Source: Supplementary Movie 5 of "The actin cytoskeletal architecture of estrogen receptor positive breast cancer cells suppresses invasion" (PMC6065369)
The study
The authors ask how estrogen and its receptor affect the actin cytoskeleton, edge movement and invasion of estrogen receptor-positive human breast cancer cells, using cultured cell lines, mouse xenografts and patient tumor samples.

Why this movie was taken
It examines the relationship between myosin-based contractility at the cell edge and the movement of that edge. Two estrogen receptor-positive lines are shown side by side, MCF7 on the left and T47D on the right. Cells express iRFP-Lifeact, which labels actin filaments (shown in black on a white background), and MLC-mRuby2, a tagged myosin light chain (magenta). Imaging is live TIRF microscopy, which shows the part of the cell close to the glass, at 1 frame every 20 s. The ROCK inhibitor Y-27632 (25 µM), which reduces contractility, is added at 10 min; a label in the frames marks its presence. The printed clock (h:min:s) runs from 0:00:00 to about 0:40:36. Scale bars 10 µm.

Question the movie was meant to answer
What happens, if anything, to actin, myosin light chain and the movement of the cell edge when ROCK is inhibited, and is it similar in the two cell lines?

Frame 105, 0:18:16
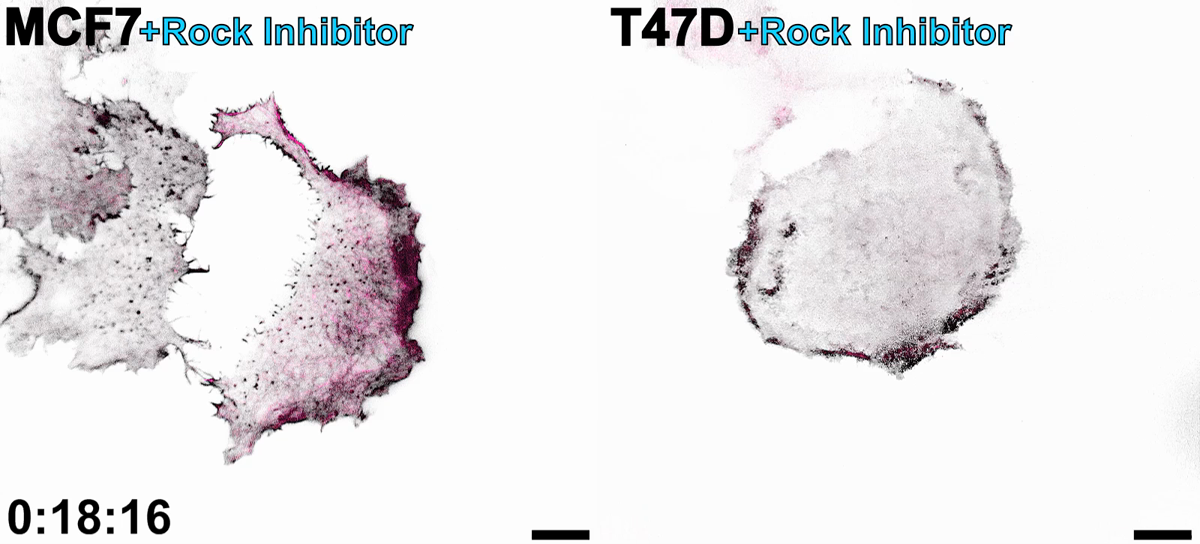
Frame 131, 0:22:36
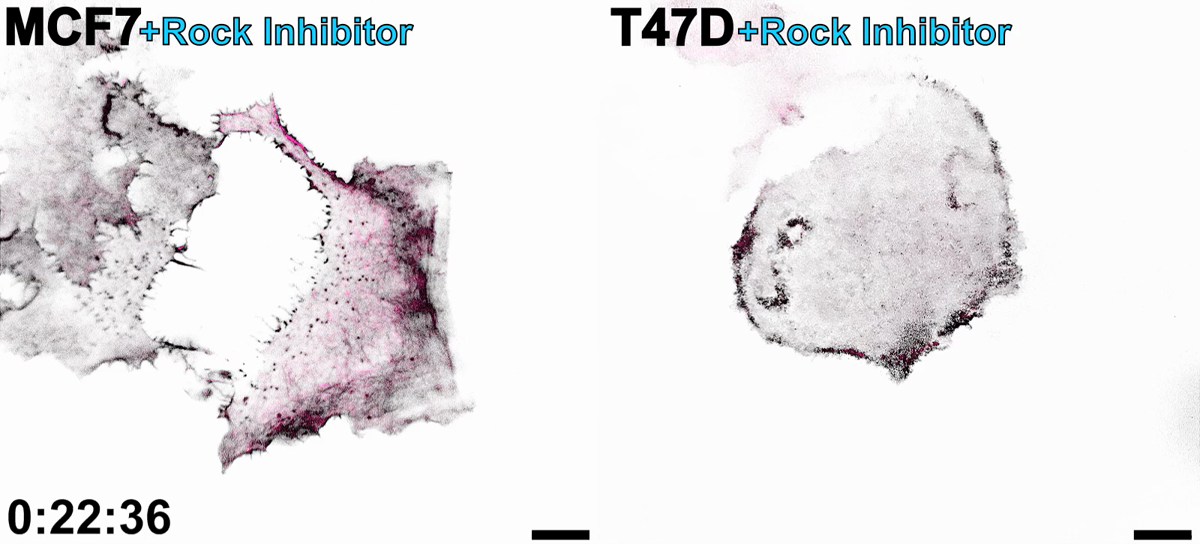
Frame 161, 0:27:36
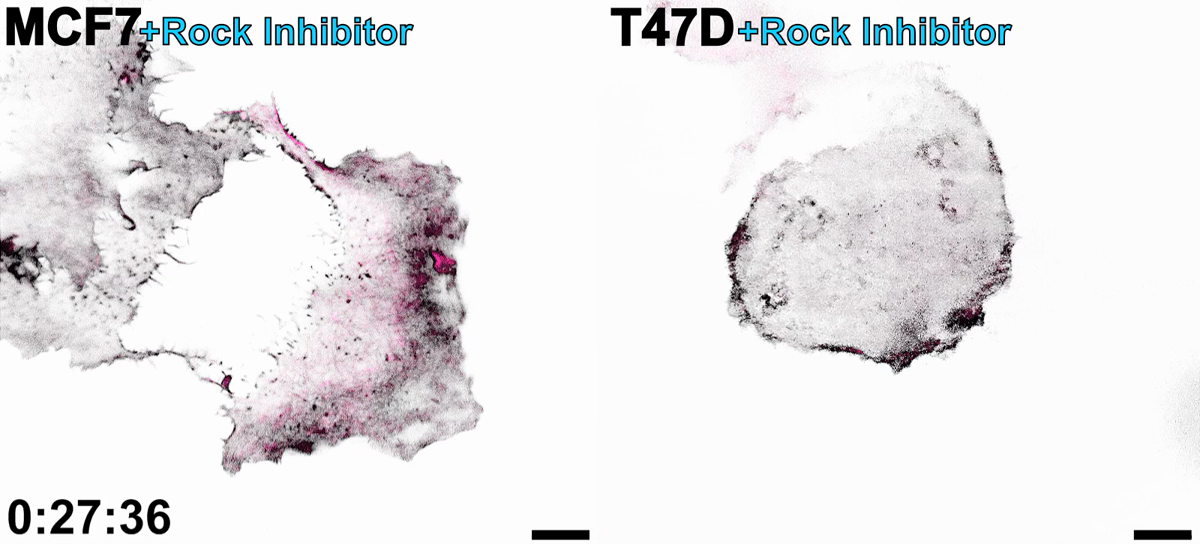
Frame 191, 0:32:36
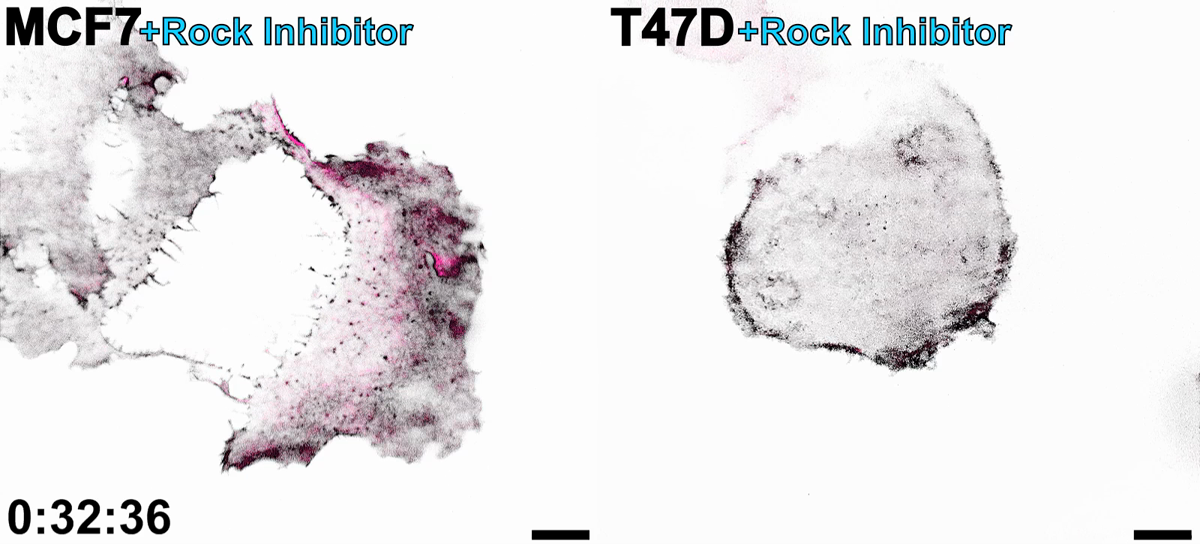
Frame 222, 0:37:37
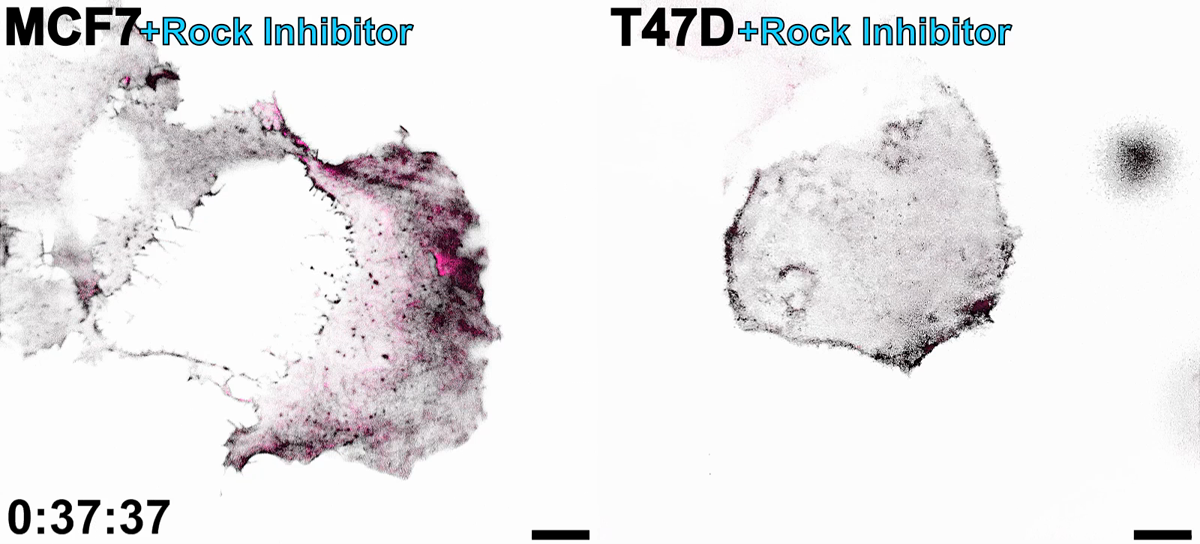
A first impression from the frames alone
T47D answers ROCK inhibition with internal actin arcs and rings instead of edge advance. Seen: no such arcs exist in the 10 min before the drug. From about 15-16 min curved actin structures appear inside the rim, close into rings and break into beads, with little visible MLC in them. Meanwhile the edge gains only 1-3 µm. Known: podosome-like rosettes and ventral actin waves are ring-shaped basal structures driven by branched actin assembly, and lower contractility can favour them. Inference: actin assembly released by loss of rim myosin may be spent on basal rings in T47D rather than on a lamellipodium, so the two lines may differ in where actin is nucleated rather than in whether it is released. The background does not mention these rings.

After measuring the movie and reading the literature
Actin rings under one ROCK-inhibited T47D cell
In the one T47D breast cancer cell filmed, expanding beaded actin rings appeared on the underside within minutes of adding a drug that relaxes contractility, alongside rather than instead of outward movement of the nearby edge; whether the drug caused them is untested.

This rests on one T47D cell, without a vehicle control, z-stack or molecular marker. That the drug causes the rings, how they form and whether cell lines differ are untested.

What is seen is clear. Before Y-27632 the cell has a myosin-rich actin rim and a plain basal interior, apart from faint dots. Within about 1-3 minutes of the drug, foci brighten inside the left rim, become arcs by about 15 minutes, open into rings and break into beads; a second site appears at upper right about 18 minutes into the movie. I count at least five openings by eye. Large interior actin structures peak at 8.6% and 8.2% of two boxes, from 0-1.4% before, with the centre near zero; the upper site falls back to 1-2% by the end. Two measured rings expand at roughly 0.25 and 0.7 µm/min with dim centres once open. Myosin signal on them is low, slightly above background on one, at a time when it is lost cell-wide.

The claim 'instead of edge advance' fails. Median advance is about 1.3 µm, but sectors run from -2.5 to +6.8 µm, and the rim beside the first rings moves out 4-7 µm as they form. Rings and protrusion coexist.

What the rings are is inferred. Expansion and recurrence fit ventral actin waves; beads and pinching fit podosome rosettes. In U2OS, blebbistatin raises integrin-wave frequency (PMC3206032); in Src-transformed fibroblasts Y-27632 raises rosette fission, though BDM suppresses rosette assembly and fission (PMC5765046). Both rings move slower than the U2OS mean. Dorsal ruffles and membrane lift-off are less likely but not excluded.

MCF7 gives no clean comparison. Control panels at 50 and 75 µM show clusters before the drug that later disperse. One EVL-overexpressing panel at 75 µM shows expanding actin-lined clear zones, probably a neighbour underlapping. My detector also rises in a thin MCF7 cell, so it cannot rank the lines.

Fig. 3a prints this cell with rings visible at 20, 30 and 40 minutes; I found no mention of them in legend or text. What remains new is a single unremarked sighting of a known kind of structure. Vehicle-treated T47D cells come first, then CK-666 with Y-27632 and a vinculin or Tks5 marker.

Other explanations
1) Spontaneous rings coinciding with the drug or medium addition: for, one cell, no vehicle control, faint dots at frame 62; against, two separate regions rise only after the drug, though regions of one cell are not independent. About 15% for the cause; it does not change what the rings are.
2) Membrane lift-off, invagination or neighbour underlap giving a hole with an actin rim: for, open centres are dim and a neighbour touches the upper left; against, rings start as solid foci and are separate from the neighbour. About 15% as sole cause; may coexist with a rosette.
3) Circular dorsal ruffles: against, sharp in TIRF well inside the cell; no z-stack, so not excluded. About 10%.
4) Focus, bleaching, splice or display artefact: against, centre box near 0 while structures move coherently; doubled frames and debris passing at 37-38 min do not make rings. Under 3%.
5) Rim-bundle remnants moving inward: against, foci grow inside an intact left rim, and the upper box is at 0 in frames 80-100 before rings appear. About 7%.

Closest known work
Nearest: PMC3206032 (opened, passages). Adhesive ventral F-actin waves by TIRF, Arp2/3-positive in U2OS, 1.61±1.06 µm/min; integrin-wave frequency enhanced by blebbistatin. Same: moving basal actin independent of the edge, seen more under low contractility. Differs: cell types, drug, markers. Left as new: only the sighting, in one T47D cell, of rings starting minutes after Y-27632.
PMC5765046 (opened, passages). Podosome rosettes in Src-transformed fibroblasts; Y-27632 or ROCK II depletion raises concave shape and fission, BDM suppresses assembly and fission. Same: drug, rosette shape, pinching. Differs: Src-driven, MLC localised in rosettes.
PMC12380181 (opened, passages). Review: myosin II and active RhoA-ROCK are depleted from wave fronts.
PMC4695156 (not opened, search result). SHP2 promotes invadopodia by suppressing Rho signalling.
Ten searches of titles and abstracts returned no report in T47D.

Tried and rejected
Whole-cell area and eroded-mask interior count: rejected, the mask jumps as the neighbour merges and the interior includes rim bundles; so total cell spreading was not measured. First fixed boxes: the left box includes rim and shows only 3.9% before against 5.0-7.8% after, a weaker contrast; tighter boxes were used. Those boxes were placed knowing where rings form.
The blob detector also rises in a thin MCF7 cell after the drug (0-3.5% before, up to 12.7%), and starts at about 14% in the large MCF7 cell before falling. Frames show overlapping fronts and stress fibres, not rings, but the detector therefore cannot support a line difference.
'Nothing similar in MCF7' was dropped because of the EVL-overexpressing panel at 75 µM. The ring-versus-edge trade-off was tested and rejected. Ring centres were chosen by hand, for two rings only.

